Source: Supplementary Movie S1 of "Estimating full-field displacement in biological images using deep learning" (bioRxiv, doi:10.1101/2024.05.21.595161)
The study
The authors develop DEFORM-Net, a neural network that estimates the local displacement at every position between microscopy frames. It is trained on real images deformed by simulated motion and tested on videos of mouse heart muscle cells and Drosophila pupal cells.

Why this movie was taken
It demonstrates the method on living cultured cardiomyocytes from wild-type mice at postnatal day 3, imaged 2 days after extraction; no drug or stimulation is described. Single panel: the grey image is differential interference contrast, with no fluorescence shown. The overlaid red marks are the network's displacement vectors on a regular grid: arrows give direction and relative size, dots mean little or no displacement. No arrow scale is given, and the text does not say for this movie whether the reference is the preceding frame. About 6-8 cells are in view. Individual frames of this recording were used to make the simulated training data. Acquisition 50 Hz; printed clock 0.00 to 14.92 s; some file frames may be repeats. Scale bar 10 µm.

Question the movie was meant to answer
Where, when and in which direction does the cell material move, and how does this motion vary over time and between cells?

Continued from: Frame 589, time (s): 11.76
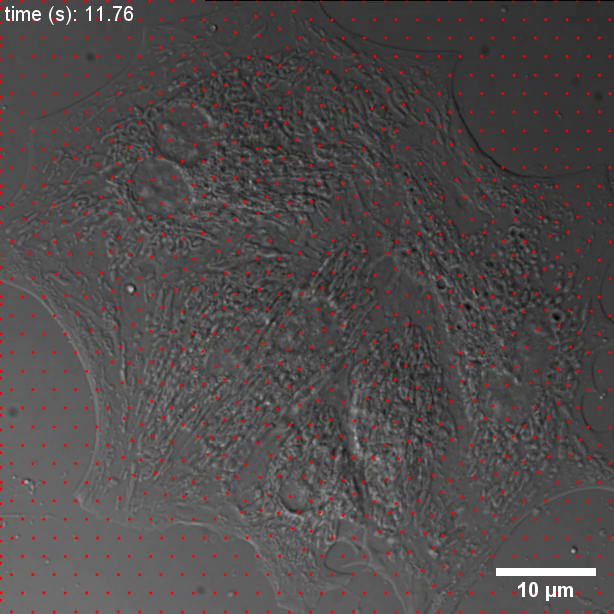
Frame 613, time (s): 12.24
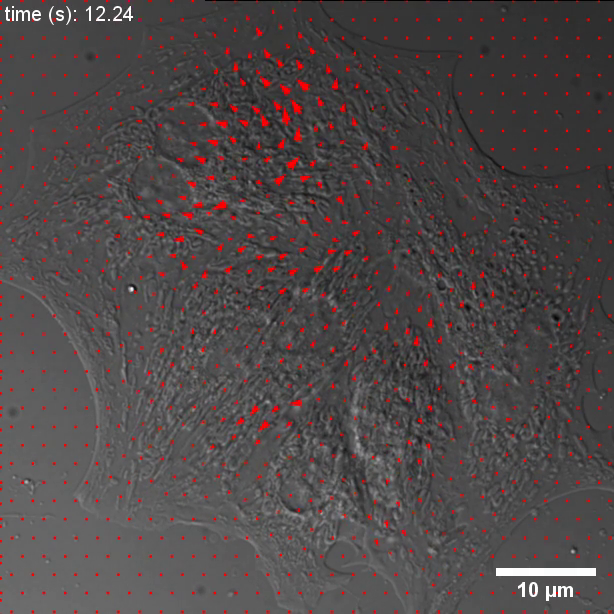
The group fires a twelfth beat, with shortening, turning point and relaxation all visible. The cells rest through 12.00 s, then all shorten at 12.04 s, the binucleate and oblique cells most strongly. At 12.08 s the compact cell's two ends still pull strongly toward its middle while material beside the binucleate cell's nuclei moves only slightly away from them. This order repeats that of 11.00 to 11.04 s, so the compact cell's stroke reproducibly ends later, by about 0.02 s, near the sampling limit.

Near-stillness at 12.12 s marks peak shortening. At 12.16 s the compact cell's lower end moves outward, the first sign of relaxation, while the binucleate cell is still contracted. Recoil spreads through the compact and oblique cells at 12.20 s, and at 12.24 s the binucleate cell's contents spread vigorously upward and back toward the nuclei, as expected when cross-bridges detach and strained elastic elements recoil. The compact cell thus pulls last and lets go first, so a simple conduction delay cannot explain its timing alone; a shorter calcium rise or a stiffer load could.

The right-hand cell is still displaced at 12.24 s. Relaxations from 0.16 to 12.24 s still average 1.1 s per beat.

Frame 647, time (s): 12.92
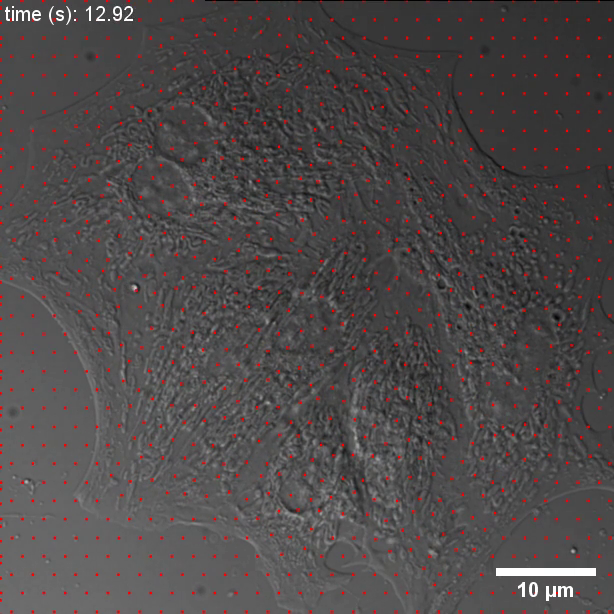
The group completes its twelfth relaxation in two stages, then rests. The binucleate cell's broad spreading has almost stopped by 12.36 s, so most of its cross-bridges have probably detached and its elastic recoil is largely spent. Yet at 12.48 s a narrow strip of its upper margin moves again while the rest of the cell stays still, much like the late patches after the tenth and eleventh beats.

The oblique cell also moves in short patches along its fibre axis. They occupy different sites at 12.36, 12.48 and 12.56 s, and a small part of the right-hand cell joins in at 12.48 s. Movement confined to such small areas suggests that groups of myofibrils finish relaxing at different times. Local calcium release could do the same, but the sampling is too sparse to show a travelling wave.

From 12.72 to 12.92 s all cells are still, consistent with low diastolic calcium. A 1.1 s rhythm predicts relaxation near 13.3 s.

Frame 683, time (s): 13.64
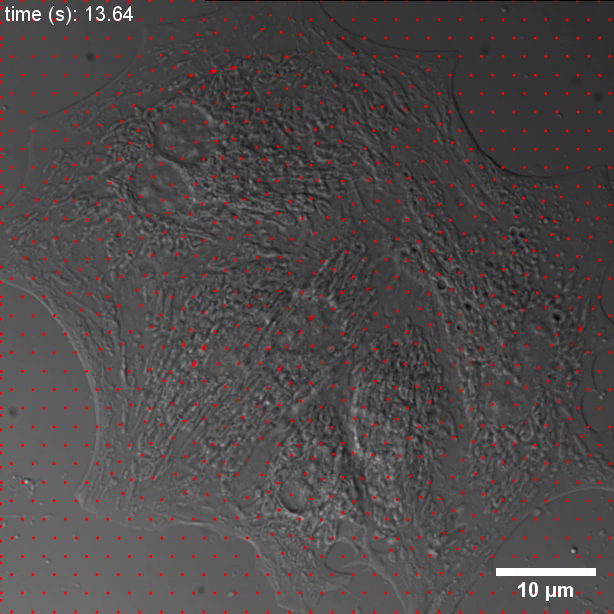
The group fires a thirteenth beat on schedule, seen from strong, shared shortening to rest. At 13.04 s material beside the binucleate cell's nuclei moves away from them to meet material drawn in from the upper margin, while the oblique and compact cells pull their ends inward. Compared with the similar pull at 9.84 s, this gives about 1.07 s per beat. The compact cell is still finishing its pull at 13.08 s.

All contents are still at 13.12 s. By 13.16 s the binucleate cell remains contracted, but vectors in the compact cell already point outward, so it again relaxes first. Recoil is strong in the compact and oblique cells at 13.20 s and in the binucleate cell at 13.24 s; the weak return toward its nuclei at 13.28 s is the last of it.

The right-hand cell moves most along its outer margin, far from these neighbours, and is about half returned only 0.24 s after the beat begins. Tugging should fade with distance and end with the neighbours' recoil, so it probably contracts itself and relaxes more slowly.

The oblique cell overshoots its resting length, then shortens again by about half its stroke from 13.36 s, with patches until 13.52 s, before near-rest at 13.64 s.

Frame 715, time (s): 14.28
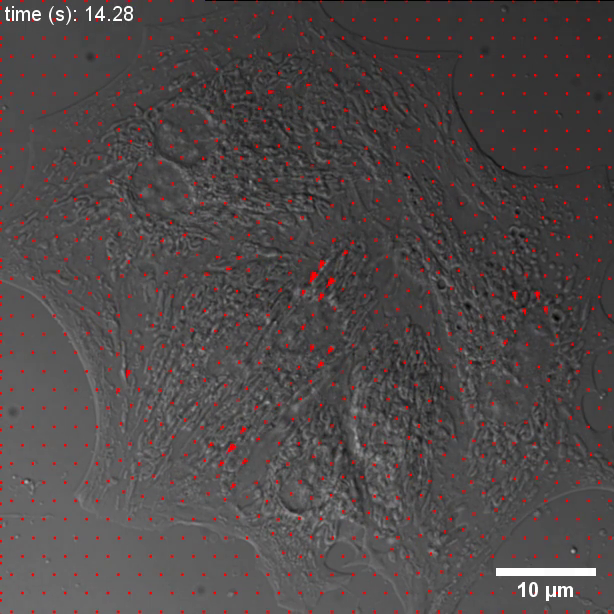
The group fires a fourteenth beat, shared by all cells and followed by vigorous relaxation. After rest from 13.76 to 13.96 s, every cell shortens at 14.00 s, with the compact cell still pulling at 14.04 s. The stillness at 14.08 s is the turning point. The compact cell and the upper oblique cell let go first, at 14.12 s; at 14.16 s cross-bridges are probably detaching across all three cells, as the compact cell's two ends move apart and the oblique cell's lower part slides outward along its fibre axis. The binucleate cell's spreading upward and back toward the nuclei peaks at 14.20 s, and the right-hand cell returns last. Thirteen intervals since 0.16 s average about 1.08 s, supporting steady pacing.

By 14.28 s the binucleate and compact cells are almost still, but patches near both ends of the oblique cell and one in the right-hand cell still move. The oblique cell's patches shift the same way, toward its lower end. Symmetric recoil would drive its ends apart, so some myofibril segments may still hold tension, or contract locally, while others lengthen.

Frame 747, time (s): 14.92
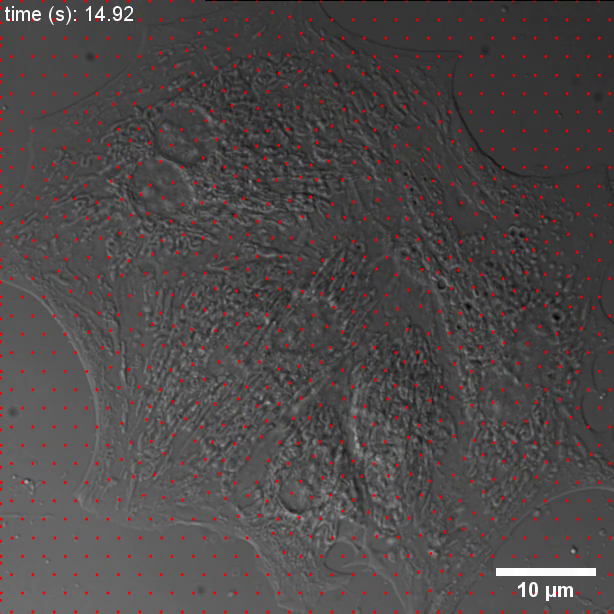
The group completes its fourteenth relaxation with another late, local stage, then rests until the recording ends. While the binucleate and compact cells move little, the oblique cell's ends reach about 0.06 µm farther apart than at rest at 14.36 s, with a strong patch near its lower end, and then approach again by about 0.2 µm by 14.48 s as material beside its nucleus moves along the fibre axis. In the right-hand cell, the moving patch appears to reverse direction by 14.40 s, and a stronger one appears at the inner border at 14.48 s.

Such overshoot, reversal and relocation fit poorly with one passive recoil. Small groups of myofibrils probably contract or release at different times, perhaps because coupled sarcomeres compete, or because of local calcium release or a wave that calcium imaging could test.

By 14.60 s motion is nearly gone, and all cells are quiet through 14.92 s, consistent with low diastolic calcium. The roughly 1.08 s rhythm puts the next relaxation near 15.2 s, beyond the recording, so this stillness is an ordinary pause rather than arrest.

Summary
These newborn mouse heart cells contract spontaneously without described stimulation. Membrane excitation normally raises calcium, letting myosin pull on actin; calcium removal then allows cross-bridge detachment and elastic recoil. The movie shows only the mechanical result.

The group made 14 beats, with a mean interval of 1.08 s. In every beat the binucleate, oblique, compact and right-hand cells shortened together, most of the stroke taking about 0.04 s (for example 1.04, 3.44, 7.76, 8.80, 9.84, 11.00 and 14.00 s). They held for roughly 0.1 s and recoiled in a repeated order: compact cell and upper oblique cell, then binucleate cell, then right-hand cell. The shared stroke was nearly constant from beat to beat; vector size at any moment mostly reflects which phase was caught. Smaller, patchy movements continued until about 0.5 to 0.7 s after each beat began, chiefly in the oblique and right-hand cells. The group ends at rest at 14.92 s, with its contents close to their earlier resting positions (11.76 s).

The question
The movie answers where, when and in which direction the material moves. In shortening, the compact cell's lower end moves about 0.26 µm toward its middle, the binucleate cell's material moves about 0.18 µm away from its nuclei and about 0.26 µm in from its upper part, and the oblique cell's two ends approach by about 0.3 µm along its fibres. The right-hand cell moves about 0.17 µm along its inner border and 0.1 µm at its outer margin. These distances come from the image texture and the scale bar. Relaxation reverses each direction. The vectors describe motion toward the next displayed moment: at 9.84 s they are large while the contents have not yet moved. Half of the return is reached about 0.13 to 0.16 s after onset in the compact cell, 0.18 s in the binucleate cell and 0.23 to 0.26 s in the right-hand cell. That late return, and motion at its outer margin, make passive tugging an unlikely explanation for the right-hand cell. Forces, voltage and calcium are not reported.

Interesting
1. After each beat the oblique cell usually lengthens slightly past rest and then shortens again, most strongly at 8.16 to 8.24 s, when its ends approached by about 0.24 µm while its neighbours were nearly still. Size and timing vary between beats. In human cardiomyocytes, coupled sarcomeres overextend at the end of contraction and oscillate largely at random (PMC13574337); delayed local calcium release is the alternative. I am confident of the motion, but not of its cause. Fast calcium imaging with and without ryanodine receptor block could separate these.

2. The compact cell ends its pull about 0.02 s later than the binucleate cell (11.04, 12.08 s) but relaxes about 0.03 to 0.05 s earlier (12.16, 13.16 s). The early relaxation is seen in every beat and is secure; the pull delay is near the sampling limit. Conduction delay alone would shift both phases the same way, so a shorter calcium rise or a stiffer load is likely. Calcium and voltage imaging at higher frame rate would test it.

3. The beats may quicken: onset intervals fall from 1.28 s (1.04 to 2.32 s) to 0.96 s (13.04 to 14.00 s). However, the very first interval was also about 1.04 s, and the trend is weak when relaxations are used instead. My confidence is low over 15 s; longer recordings at controlled temperature and illumination would help.

